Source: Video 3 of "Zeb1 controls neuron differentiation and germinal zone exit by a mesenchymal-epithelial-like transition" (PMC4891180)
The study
The authors purify granule neuron progenitors and granule neurons from the cerebellum of postnatal day 7 mice, introduce expression plasmids by nucleofection, and test how the transcription factor Zeb1 and genes it may regulate affect differentiation, cell shape and movement.

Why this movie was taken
It is the control, without added Zeb1, for a set of movies of cells given Zeb1 alone or Zeb1 plus one other gene. Cells are in dissociated culture on a thin poly-L-ornithine coating. Green is Centrin2-Venus, which marks the centrosome; the paper also uses it as a cytoplasmic marker. Red is H2B-mCherry, which marks the nucleus. Single panel, spinning-disk confocal imaging. The printed clock (hours:minutes:seconds) runs from 00:18:06 to 01:48:00 over 46 frames, about 2 min apart if evenly spaced. Scale bar 10 µm.

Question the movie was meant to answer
How do control granule neurons behave over time in culture: do they move, where are the centrosome and nucleus relative to each other and to the cell's processes, and what shape do moving and non-moving cells have?

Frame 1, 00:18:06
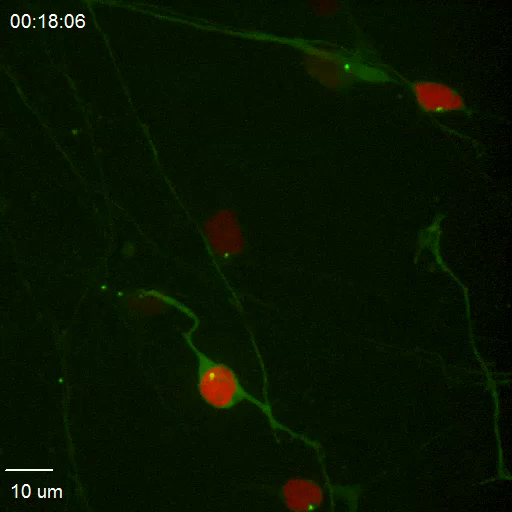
These are young cerebellar granule neurons, small cells with little cytoplasm around a nucleus and thin neurites that end in growth cones. In other work, migrating granule neurons advance in steps: the centrosome moves into a cytoplasmic swelling in the leading process, then actomyosin and microtubule motors bring the nucleus after it. Zeb1 is thought to hold progenitors back from this programme, so these control cells set the baseline of shape and motility.

The cells have already differentiated enough to be polarised. The best-labelled neuron is bipolar, with Centrin2-Venus filling a tapered process at each end of a round H2B-mCherry nucleus about 8 µm across. Its centrosome overlaps the nucleus in this view, on the side facing the curved process, so it probably lies just above or below the nucleus and has not moved out ahead. Other cells differ: one nucleus is elongated along its neurites with the centrosome at its edge, while a nearby centrosome sits in a cytoplasmic swelling beside a dim nucleus, an arrangement that would suit a cell preparing to move, if the two belong together. A long neurite ends in a spread, growth-cone-like tip. One frame cannot show which cells are migrating, or which process leads.

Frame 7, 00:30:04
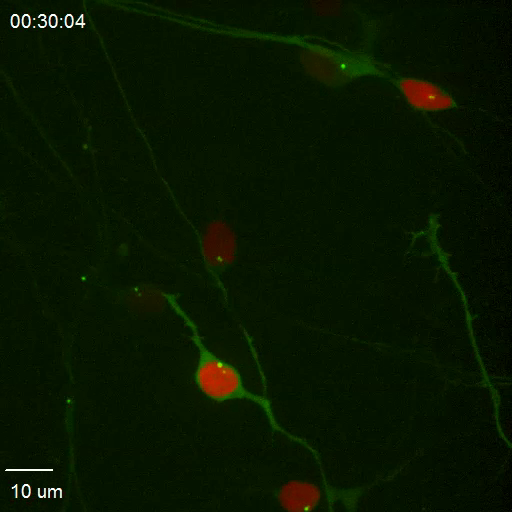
The neurons are reorganising over a few micrometres, with centrosome movement and nuclear movement only loosely coupled. In the bipolar neuron the brighter Centrin2-Venus spot reaches the base of the curved process within 2 min, then overlaps the nuclear rim again by 00:30:04, while the nucleus shifts only about 1 µm. Centrosome excursion alone therefore did not commit this cell to a step. Its process straightens and draws back several micrometres, probably by actomyosin tension and weak adhesion. A fainter second spot over the nucleus may be the other centriole.

The dim central nucleus fits the two-stroke model better: it becomes oval and moves about 2 µm toward its centrosome, which ends up overlapping its front. The elongated nucleus also moves about 2 µm, briefly rounding on the way, so it is probably deformed by changing forces. Two centrosomes without visible nuclei travel 4–5 µm, perhaps in migrating, weakly labelled cells. The long neurite's growth cone changes from a spread tip to filopodia without advancing.

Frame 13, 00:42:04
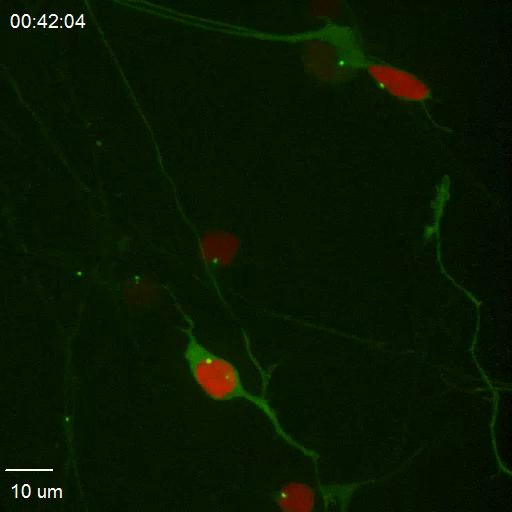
The neuron with the elongated nucleus completes what looks like a two-stroke migration step. Its centrosome crosses from the middle of the nucleus to the front and stands just ahead of the tip by 00:38:03. The nucleus then narrows and covers about 5 µm in roughly 6 min, while the centrosome advances little and ends up alongside it. That order suggests pulling toward an anchored microtubule and actomyosin network, though a push from behind is possible. A thin process trails behind, so the leading side faces the swelling.

Centrosome position alone still does not predict a step. The bipolar neuron's centrosome sits in the swelling at its process base for about 10 min, then returns to the nuclear edge with the nucleus almost still, while the process beyond thins to a thread. The lowest neuron's centrosome crosses its nucleus without displacing it, and the dim central nucleus rounds up again. The cell beside the swelling, which seemed poised to move, stays put. The long neurite's growth cone now advances about 8 µm as its tip becomes compact.

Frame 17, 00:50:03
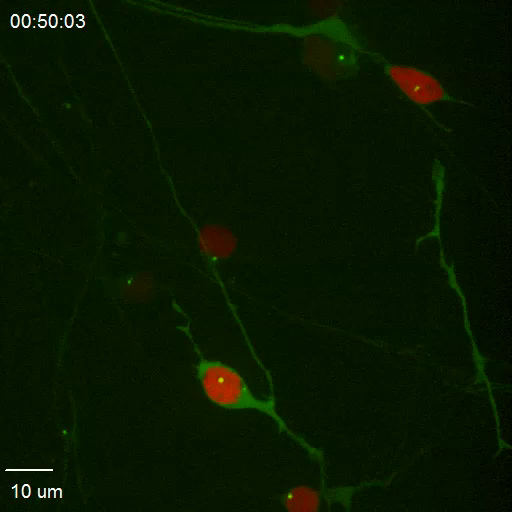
The neuron with the elongated nucleus reverses much of the step it had just made, so the earlier reading of a settled leading side toward the swelling was too firm. Backward nuclear steps are common in migrating granule neurons, where kinesin-1 and dynein both act on the nucleus (PMC11310688). Its nucleus backs up about 4 µm with the centrosome still on its swelling-facing flank. From 45:59 the centrosome then swings about 5 µm to overlap mid-nucleus. The thin process at the rear pole, reduced to a stub during the step, grows out again while the swelling-side link narrows to a thread, probably because traction there weakened. The swelling also draws off the neighbour's centrosome, which stays beside its dim nucleus and so probably belongs to that cell.

The bipolar neuron may be repolarising too. Cytoplasm leaves the base of its retracting, thread-like process and collects at the opposite one, the nucleus shifts about 2 µm that way, and the centrosome crosses to the far rim and returns to overlap mid-nucleus.

The long neurite advances another 3–4 µm, and its kinked shaft straightens, consistent with rising tension.

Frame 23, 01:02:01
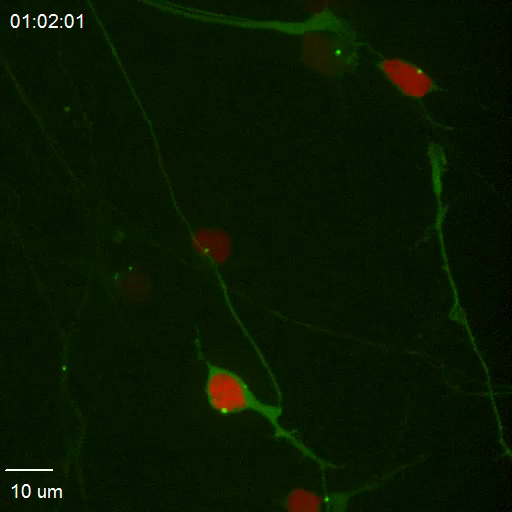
The neurons keep repositioning their centrosomes quickly, but no nucleus is carried far. In the bipolar neuron the bright Centrin2-Venus spot heads to the base of the thread-like process, then follows the nuclear edge to the flank away from the fainter spot, covering 5–7 µm in the last 2 min. The thread-like process briefly lengthens, then shrinks to about 9 µm, while the opposite one extends about 3 µm and the nucleus shifts nearly 2 µm toward it. This supports repolarisation. The fainter spot stays at the base of the thicker process, up to about 8 µm from the bright one at 01:00, so it is probably not a tightly paired centriole.

The lowest neuron's centrosome apparently crosses about 8 µm into the adjoining swelling within 2 min and stays there, yet its nucleus shifts only about 1 µm; motor coupling or traction may be lacking, though the field edge hides part of this cell. The elongated nucleus drifts about 2 µm back toward the swelling while its centrosome shuttles between its ends and flank, and a rear process shortens.

A nucleus-less spot jumps about 17 µm between frames, so the earlier reading of it as a migrating cell's centrosome is uncertain. The long neurite's growth cone advances about 3 µm and broadens.

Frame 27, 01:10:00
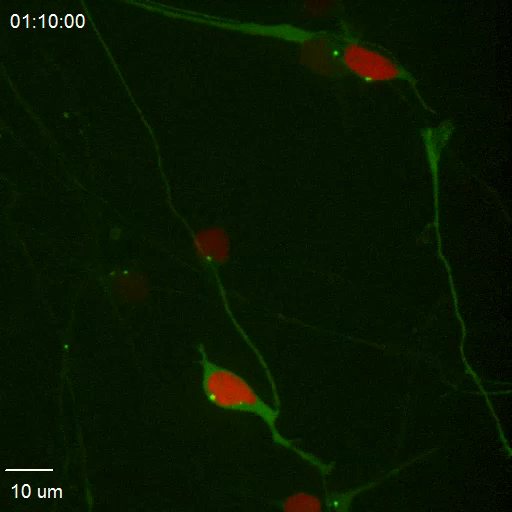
The neuron with the elongated nucleus now makes its largest move, again toward the swelling, so its earlier reversal was temporary. Its nucleus travels about 8 µm in 8 min, roughly half of that between 01:06:03 and 01:08:01. The centrosome does not lead: it rides on the rear half of the nucleus, then appears at mid-flank on the other side by 01:10:00. This weakens a strict centrosome-first model. Contraction behind the nucleus, pulling by front cytoplasm, or kinesin-1 and dynein acting on the nucleus itself, as found in granule neurons (PMC11310688), could each move it. The swelling moves ahead by a similar distance and the rear tapers into one trailing process, while the neighbour's nucleus and centrosome stay put, so the swelling probably belongs to the migrating cell.

The bipolar neuron's nucleus pushes a pointed front into its thicker process from 01:04 as the thread-like one shortens, consistent with repolarisation. The brighter centrosome spot is toward the rear, but the fainter one sits near that front, so a pull toward it remains possible. The lowest neuron's centrosome remains in its swelling without nuclear movement.

The long neurite's growth cone reaches forward early and appears to touch the tip of that trailing process at 01:04–01:06. The two part by 01:08 as the process withdraws with its cell, and the growth cone fans out, about 4–5 µm ahead of its start.

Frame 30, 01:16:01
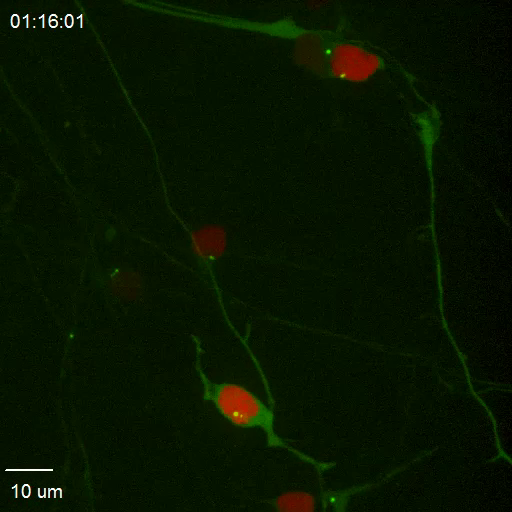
The bipolar neuron finally steps in the direction its repolarisation predicted. Its nucleus moves about 4 µm toward the thicker process, mostly after 01:12:02, and cytoplasm broadens at that process's base. The thread-like process lengthens mainly because its tip stays nearly fixed as the cell body leaves, so it now looks like a trailing tether. The brighter centrosome spot stays at the rear until 01:14:01, then closes on the fainter one from about 5 to 1 µm in this view. The two are therefore more likely a separated centriole pair than I suggested earlier.

In the neuron advancing toward the swelling, the centrosome slides along the flank to the nucleus's front half before the nucleus follows by nearly 3 µm and rounds up. This partly restores the centrosome-first model there. Its trailing process has thinned, and the long neurite's growth cone, after advancing about 2 µm, appears to touch it again at 01:16, though true contact is unproven. The lowest neuron's centrosome still stands ahead, while its nucleus edges about 1 µm away from it.

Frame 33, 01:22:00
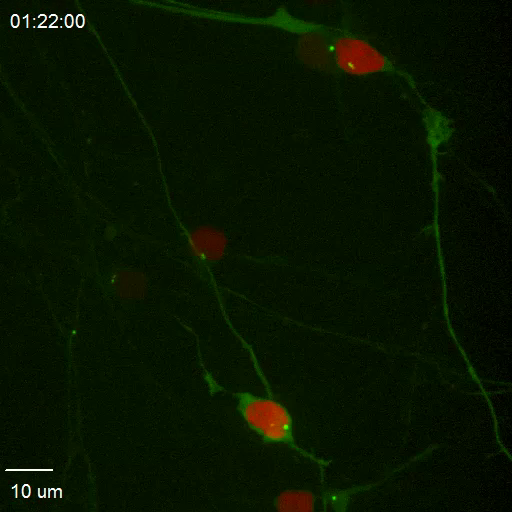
The bipolar neuron keeps migrating, and its repolarisation has become sustained translocation. Its nucleus travels about 7 µm in 6 min, at roughly 2 µm per 2 min and then about 3 µm in the last interval. The leading tip hardly advances, so the soma moves up a held process and fills the broad cytoplasm at its base. It draws level with the junction where a long, thin neurite, in place since the start and now about twice as bright, joins that process. This neurite may be the cell's own branch or another cell's axon; if it is a branch, it is about to become a second trailing process. The brighter Centrin2-Venus spot first rides on the rear flank while the fainter one leads, then reaches the front edge by 01:22:00, apparently overtaking it. Nuclear advance therefore began before the brighter spot led, consistent with rear contraction, or with pulling through front cytoplasm or the fainter centriole. A cytoplasmic knot stays behind, joined by a link too thin to see at the end; adhesion probably holds it there.

The upper migrating neuron pauses: its nucleus drifts back only 1–2 µm and tapers rearward. The long neurite's growth cone spreads without advancing, supporting a stall at the trailing process. The lowest neuron still does not follow its centrosome.

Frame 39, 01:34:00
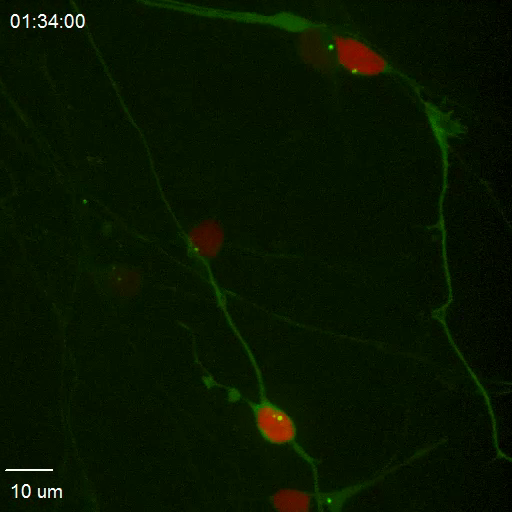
Both migrating neurons pause, although their centrosomes stay restless. The bipolar neuron's nucleus gains only about 2 µm, all by 01:26, then stops. Its brighter Centrin2-Venus spot slips back from the leading edge, reaches the base of the trailing processes by 01:30:02, and rejoins the fainter spot over the nucleus by 01:34:00. Standing in front therefore did not sustain migration. The rear cytoplasm fails to follow and pinches into a second bead on the tether, suggesting that adhesion holds it while the soma pulls away.

The upper neuron's centrosome appears to pass ahead of the nucleus, close to the neighbour's, around 01:28–01:30, then returns to the flank without nuclear advance. The lowest neuron's nucleus also still ignores its centrosome.

The long neurite's growth cone compacts and re-fans with little advance while its shaft kinks at a new side protrusion, perhaps a local adhesion.

The nucleus-less spot travels roughly 28 µm, up to 12 µm in 2 min, too fast for typical granule neuron migration; it is more likely neurite cargo than a migrating cell's centrosome, as I first suggested.

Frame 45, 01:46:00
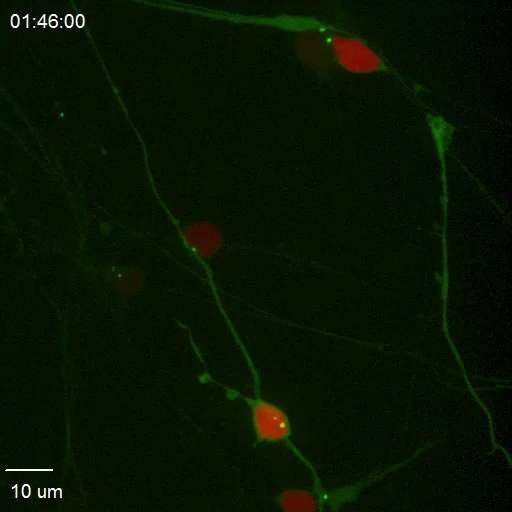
Neither migrating neuron makes net progress while the centrosomes keep moving. The upper neuron shows the decoupling most clearly. Its nucleus noses about 2 µm forward, tapering over the neighbour's, at 01:36–01:38 while its centrosome slides the opposite way, and it falls back by 01:40:01. The centrosome stays at the rear pole for about 4 min, then apparently crosses about 14 µm to the front swelling beside the neighbour's by 01:46:00, yet the nucleus does not follow. Such speed suggests microtubule motors acting without effective nuclear coupling or traction.

In the bipolar neuron the two Centrin2-Venus spots separate, overlap and swap sides over a nearly stationary, rounding nucleus, supporting a mobile centriole pair. Its beads stay anchored while the distal tether brightens.

The lowest nucleus shifts 1–2 µm toward its centrosome, but mostly regains ground it lost after 01:10, so this is only weak evidence of following.

The long neurite's growth cone briefly extends, then withdraws and compacts, ending slightly behind its start. Its shaft kink straightens by 01:38:01, probably as a local adhesion releases, and a transient side protrusion forms nearer the tip.

The nucleus-less spot covers about 14 µm in 2 min and then reverses. The upper centrosome can be as fast, so speed alone does not identify it; its long run without a nucleus in tow favours cargo.

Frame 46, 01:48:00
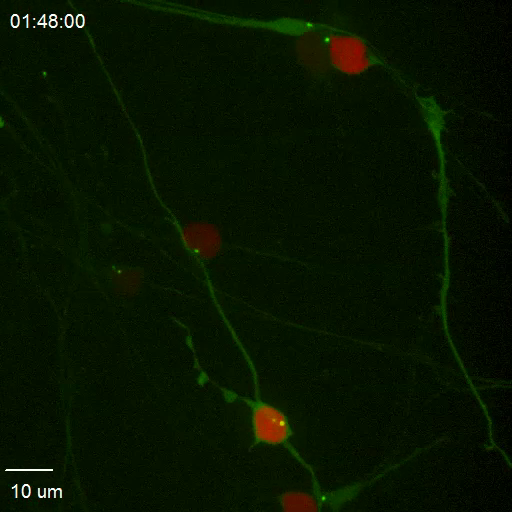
The upper neuron now shows centrosome-led movement, with its nucleus beginning to follow after the long pause. The Centrin2-Venus spot nearer the swelling, probably this cell's centrosome, moves about 3 µm further into it while the neighbour's barely moves. The nucleus shifts 1–2 µm the same way and rounds up from its tapered shape, suggesting restored coupling or released rear tension, but so small a shift could be another wobble.

The long neurite's growth cone advances about 4–5 µm along the line of the trailing process, so my stall there was only temporary. Its shaft thickens behind the tip, perhaps as cytoplasm moves forward.

The bipolar neuron stays put, and its tether gains a third bead, probably cytoplasm gathering as the thin process remodels. The lowest nucleus does not build on its earlier shift.

Over the movie, these control neurons moved in intermittent, reversible steps. Their centrosomes wandered more than their nuclei, and centrosome position alone rarely predicted a step.

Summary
These granule neurons move by relocating the nucleus along thin, adherent neurites; other work attributes this to actomyosin and to microtubule motors acting on the centrosome and the nucleus (PMC4289176, PMC11310688). Here migration was intermittent and reversible. The upper neuron stepped toward the cytoplasmic swelling around 00:36–00:42, backed up by 00:50, then advanced about 8 µm at 01:02–01:10. After small further shifts it ended roughly 20 µm from its start, with a few micrometres of that probably shared field drift.

The bipolar neuron stayed nearly still while one process thinned and cytoplasm moved to the opposite one (from about 00:46). It then travelled about 10 µm at 01:10–01:22, up to the junction where a brightening long neurite joined its leading process, left a beaded tether and paused after 01:26. The central and lowest nuclei made only small shifts. Throughout, Centrin2-Venus spots roamed faster and farther than nuclei. Separately, the long neurite's growth cone extended about 25 µm with stalls, reaching the upper neuron's trailing process. Contraction, traction and motor coupling were not labelled, so their roles are inferred.

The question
Partly answered. Control neurons do move, but unevenly: two made sustained steps, while others stayed almost in place. The centrosome could lie ahead of, over, beside or behind the nucleus. It led the upper neuron's early step (00:38) but not its largest (01:10). The bipolar neuron's brighter spot was rearward as its nucleus stretched (01:10), and reached the front only by 01:22; its fainter spot lay near the front.

Moving cells had a cytoplasm-filled leading process and a thin trailing one. Nuclear shape did not separate moving from paused cells: the bipolar nucleus elongated just before it moved (01:08–01:12) but stayed about as elongated through most of its pause, and the upper nucleus was elongated both moving and paused and rounded as it shifted forward (01:16, 01:48). Few cells, dim labelling, overlapping neighbours, a lowest cell cut by the field edge and 2-min sampling limit generalisation. Effects of Zeb1 need the companion movies.

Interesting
1. The bipolar neuron carries two Centrin2-Venus spots that separate by up to about 8 µm (01:00) and rejoin (01:16, 01:34). A dim cell beside it also shows a pair, up to about 4 µm apart (01:02). They may be loosely tethered centrioles that engage different microtubules. Moderate confidence, since overexpressed Centrin2 can aggregate. Test: pericentrin and centriole immunostaining, then faster volumetric imaging.

2. Its abandoned process forms beads, two by 01:34 and three by 01:48. Local adhesions may hold cytoplasm as the soma leaves, since the granule neuron soma can slide past adhesions that come apart only later in the trailing process (PMC4289176); or the neurite may be starting to degenerate. Bead formation is clear; the cause is uncertain. Test: image an adhesion marker and microtubules, vary substrate adhesion, and follow whether the process survives.

3. The long neurite's growth cone appears to touch the upper neuron's trailing process (01:04–01:06), loses it, meets it again by 01:16, fans out and stalls, then advances along its line (01:48). The process may guide the growth cone by contact. Low confidence: one encounter, with contact unproven. Test: label the cells differently, image their membranes in three dimensions, score many encounters, and block candidate adhesion molecules.

